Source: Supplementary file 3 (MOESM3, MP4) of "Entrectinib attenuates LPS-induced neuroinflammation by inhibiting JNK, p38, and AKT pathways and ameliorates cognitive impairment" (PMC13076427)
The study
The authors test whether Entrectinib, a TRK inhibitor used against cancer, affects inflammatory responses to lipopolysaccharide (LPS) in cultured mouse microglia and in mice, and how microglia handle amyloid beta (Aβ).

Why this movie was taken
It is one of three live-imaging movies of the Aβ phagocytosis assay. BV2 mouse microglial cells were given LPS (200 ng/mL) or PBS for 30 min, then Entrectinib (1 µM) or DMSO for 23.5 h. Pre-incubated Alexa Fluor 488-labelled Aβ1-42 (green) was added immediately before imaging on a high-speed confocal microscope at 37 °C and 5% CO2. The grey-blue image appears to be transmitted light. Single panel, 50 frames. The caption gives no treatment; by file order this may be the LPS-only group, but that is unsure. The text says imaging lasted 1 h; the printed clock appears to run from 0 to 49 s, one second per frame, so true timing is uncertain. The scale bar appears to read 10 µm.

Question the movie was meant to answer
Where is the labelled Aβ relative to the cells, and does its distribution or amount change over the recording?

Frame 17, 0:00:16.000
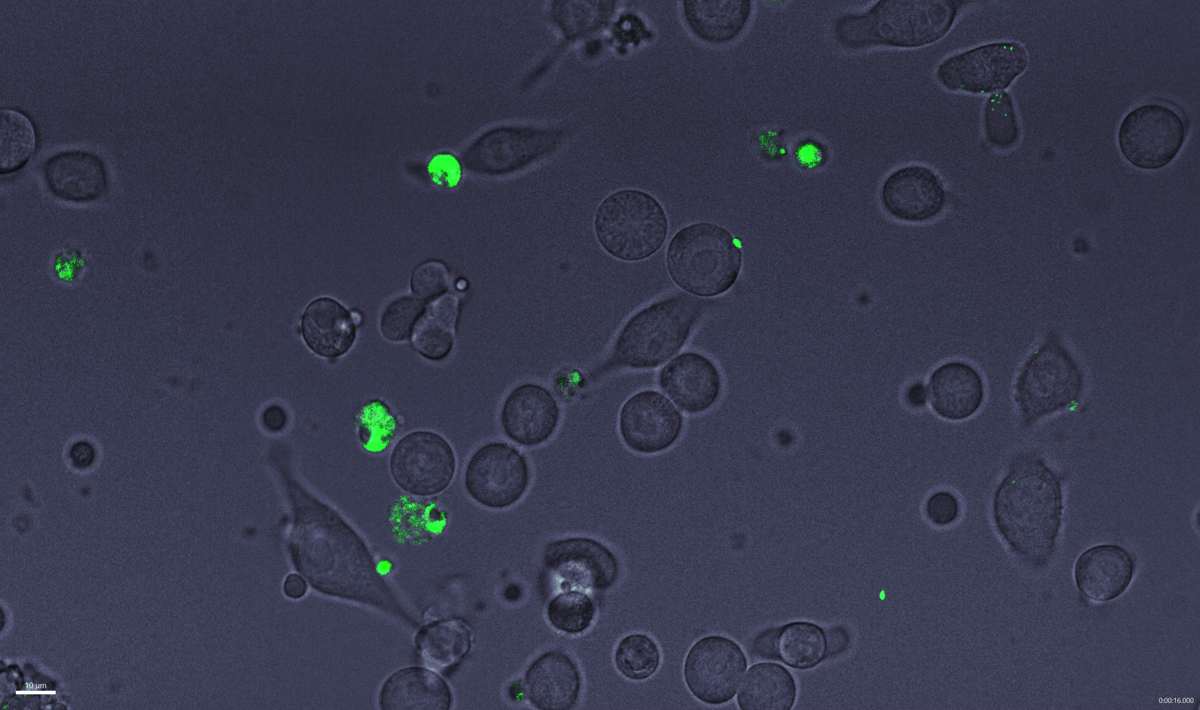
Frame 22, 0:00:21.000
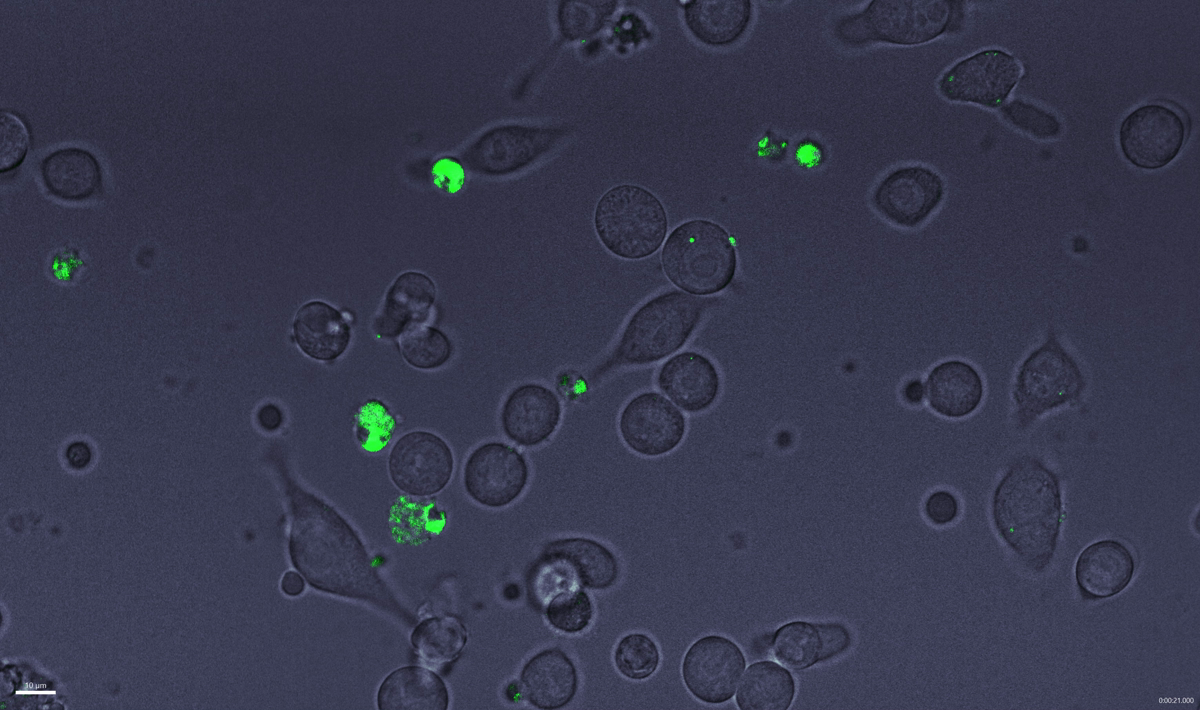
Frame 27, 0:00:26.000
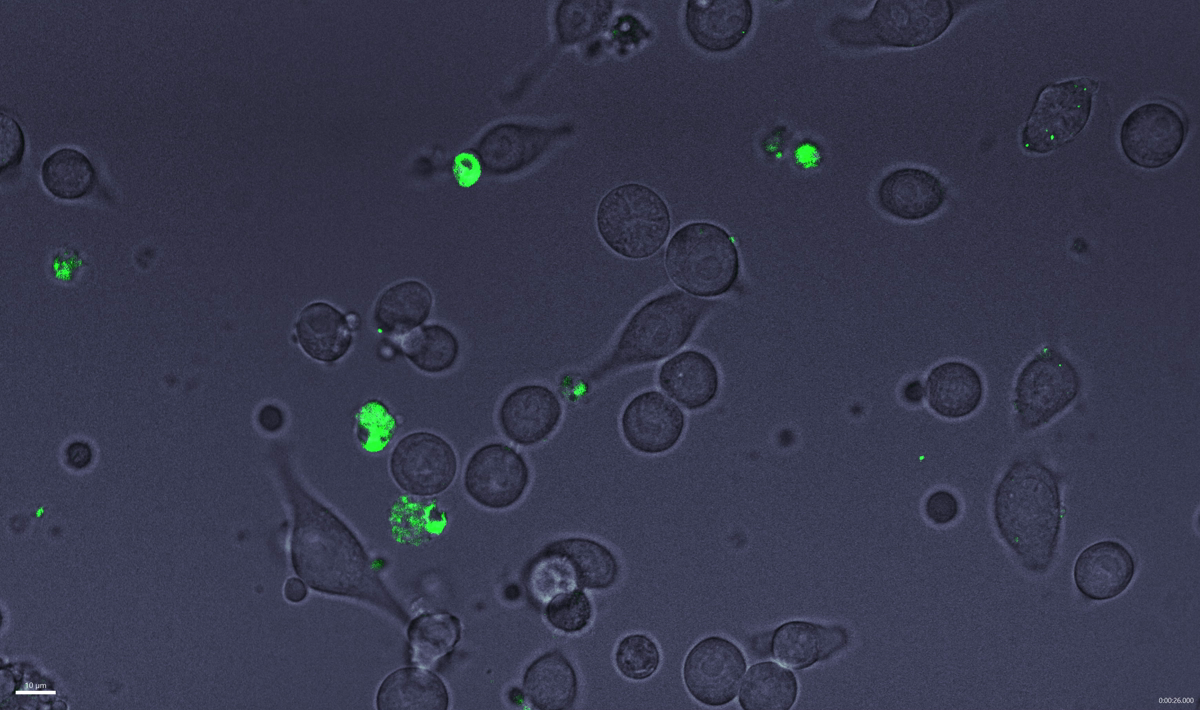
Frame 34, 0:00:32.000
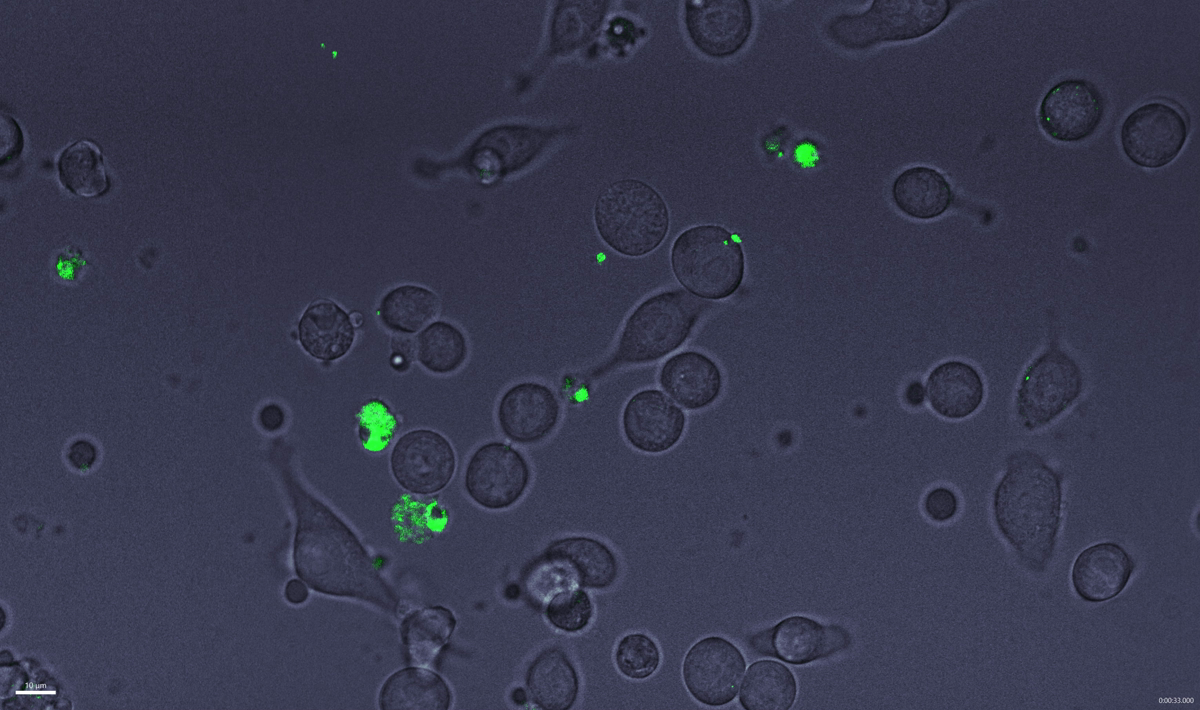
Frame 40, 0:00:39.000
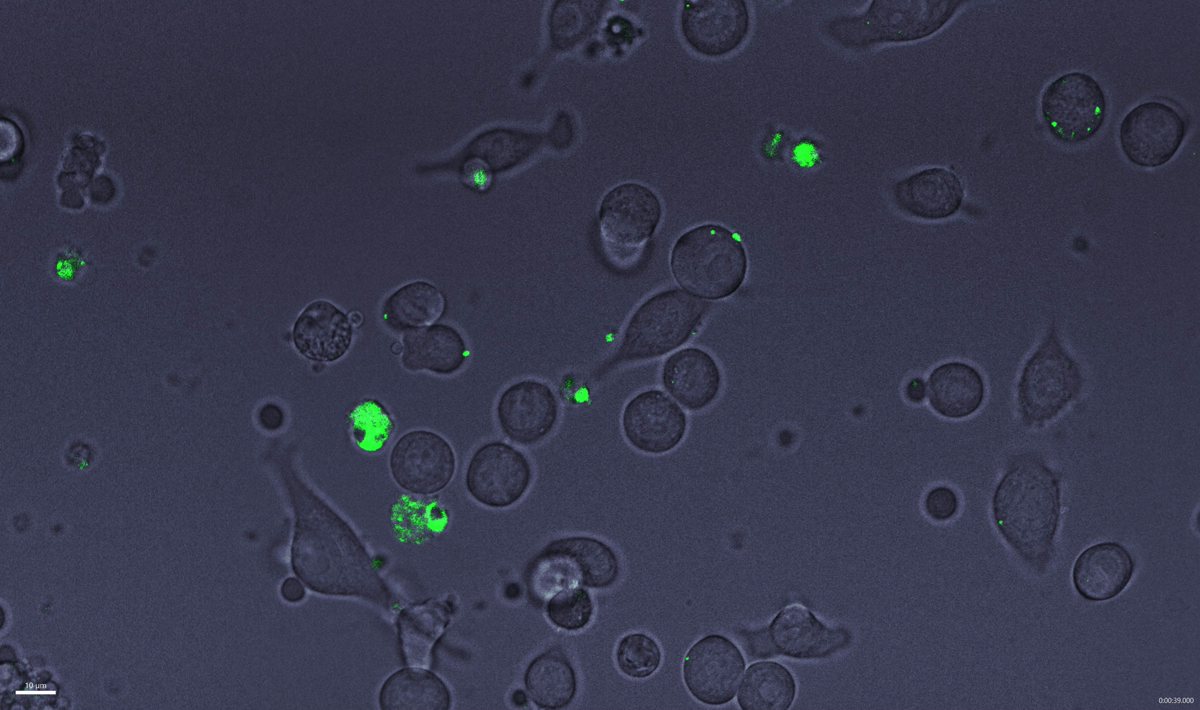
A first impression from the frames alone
The way a cell fails may decide whether its remains bind Aβ. Seen: the abruptly collapsed central cell becomes strongly labelled within a few frames. The far upper-left cell blebs and separates into lobes from about frame 31 with only faint late label. The cell beside the trio becomes coarsely granular with small blebs and stays essentially unlabelled. Established: apoptotic blebs can keep an intact membrane for some time, whereas lysed cells expose intracellular lipid, protein and nucleic acid. Inference: Aβ here may report membrane rupture rather than death in general, which would make it a confounder that depends on death mode.

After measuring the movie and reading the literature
Aβ marks collapsed cells, mostly sparing intact ones
In one film of cultured microglia, three cell bodies became coated with fluorescent amyloid-beta around the moment they visibly collapsed, while blebbing, granular or smooth dark bodies beside them stayed nearly unlabelled, so some of the "uptake" signal may really be debris of burst cells.

What cannot be tested here comes first: there is no viability dye, death-mode marker or dye-only control, so rupture, mode of death and what Aβ binds are inferences.

The first reader's observation holds. The central cell is round and almost unlabelled to frame 12, collapses by frame 13, and its signal rises from 22 to 439 by frame 50. The far upper-left cell blebs into lobes and never exceeds 28 pixels of label. The granular cell beside the trio never exceeds 8.

Two further collapses were found, making 3 of 3 labelled. A dark sphere is blank at frames 1-2, then shrinks, sheds a bleb and is labelled at frame 3. A smaller one is unlabelled to frame 33, gains a rim patch at frame 34 and loses its bright ring at frame 36. Four dark bodies in the same bath stay at zero for 50 frames, a granular round cell stays at 6 pixels or less, and a cell with a huge late bleb shows only isolated dots. Existing corpses keep gaining, so probe was available.

Several findings cut against a clean rule. In the small sphere label leads full collapse by two frames, and the central cell had a particle at its edge, so Aβ might contribute to failure. In MOESM2 a small body gains label without a collapse I can see and another jumps to saturation. The nearly unlabelled bodies in MOESM2 and MOESM4 do carry slight label. The static contrast is present in 2 of 2 other movies, the collapse sequence clearly in neither.

The interpretation is therefore narrower than proposed. The data fit loss of a surface barrier as the gate; they do not show that mode of death decides, because the small sphere passed from unlabelled to labelled and late blebbing cells were followed only briefly.

The paper treats green as internalised Aβ and, in the passages read, mentions no dead-cell exclusion. Fig. 4D-E uses washed fixed cells. The live plot, Fig. S8B, could not be opened. Large clusters hold 59-98% of green across movies, an upper estimate of corpse signal.

Nearest known work, opened, is PMC7297742: Aβ aggregates on PC12 cells, the cells burst, and Aβ keeps growing on the husk. PMC8266108, opened, shows LPS raises LDH release from BV2, so burst cells are expected. What remains new is the order, collapse and then label, in three microglial bodies with unlabelled neighbours: a useful caution for this assay, not a new mechanism.

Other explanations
(a) Aβ aggregate docks first and helps to rupture the body, about 15%. For: edge particle at the central cell before collapse, rim patch two frames before ring loss in sphere 3, and PMC7297742, where Aβ42 aggregation on PC12 cells precedes death. Against: sphere 2 is 0 px just before collapse; live cells carry puncta without dying. An early small leak would also give the rim patch.
(b) Time since death, about 8%. For: blebbing cells have only about 12-19 frames of follow-up. Against: four dark bodies and a granular cell stay dark for 50 frames.
(c) Change of plane, about 7% as a full account. Explains fading of the top corpse and perhaps the MOESM2 jump. Against: spheres and central cell are followed in transmitted light while signal grows over many frames.
(d) Free dye, non-specific trapping or autofluorescence, about 5% as a full account. Accumulation argues against autofluorescence; free dye is not excluded.
(e) The granular, blebbing or dark bodies are alive or are not dying cells: cannot be excluded without a viability dye; it would remove the death-mode contrast but not the collapse-linked labelling.

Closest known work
Nearest, opened: PMC7297742 (passages). Live 3D imaging of quantum-dot Aβ42 on PC12 cells: aggregation, blebbing, sudden death with membrane destruction, a remaining 'husk' on which Aβ keeps growing, and the idea that plaques grow from dead-cell debris. Same: a collapsed corpse as a growing Aβ deposit. Different: there Aβ coats the cell before death and is held to cause it, at 16 µM; here (250 nM stock, microglia) 3 bodies were largely unlabelled until about the time of collapse, and intact-looking dying bodies beside them were spared.
Opened: PMC8266108 (passages): LPS raises LDH release and lowers viability of BV2 cells, and BV2 Aβ uptake is measured by flow. Same cells and stimulus, so rupture in such cultures is expected; it does not show Aβ on corpses in the passages read.
Opened: PMC11710528 (whole abstract): separates surface from internalised Aβ in BV2; not about dead cells.
Search abstracts only: PMC11425970, PMC5020652, PMC3681284.
Left as new: the order of events (collapse, then label) in a few microglial bodies and the unlabelled neighbours.
Memory only: Aβ preference for phosphatidylserine-exposing cells; dead cells trapping probes.

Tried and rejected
Onset detector: recovers the central cell and sphere 2, misses the small sphere 3; most other hits are moving corpses, particles or puncta, so it gives no event rate. Size-based corpse share: clusters of 200 px or more hold 88-98% of green in the main movie, 59-92% in MOESM2, 74-97% in MOESM4 at six sampled frames; puncta clusters and aggregates inflate it, so upper estimate only. Dating collapse by transmitted-light change: too noisy for the central cell; dated by eye. First crops missed sphere 3 and were redone. First dark-body boxes were too tight for body C and were repeated. The cell at (625,230) was checked as a possible unlabelled collapse: it blebs and leaves the plane but I cannot call it ruptured.

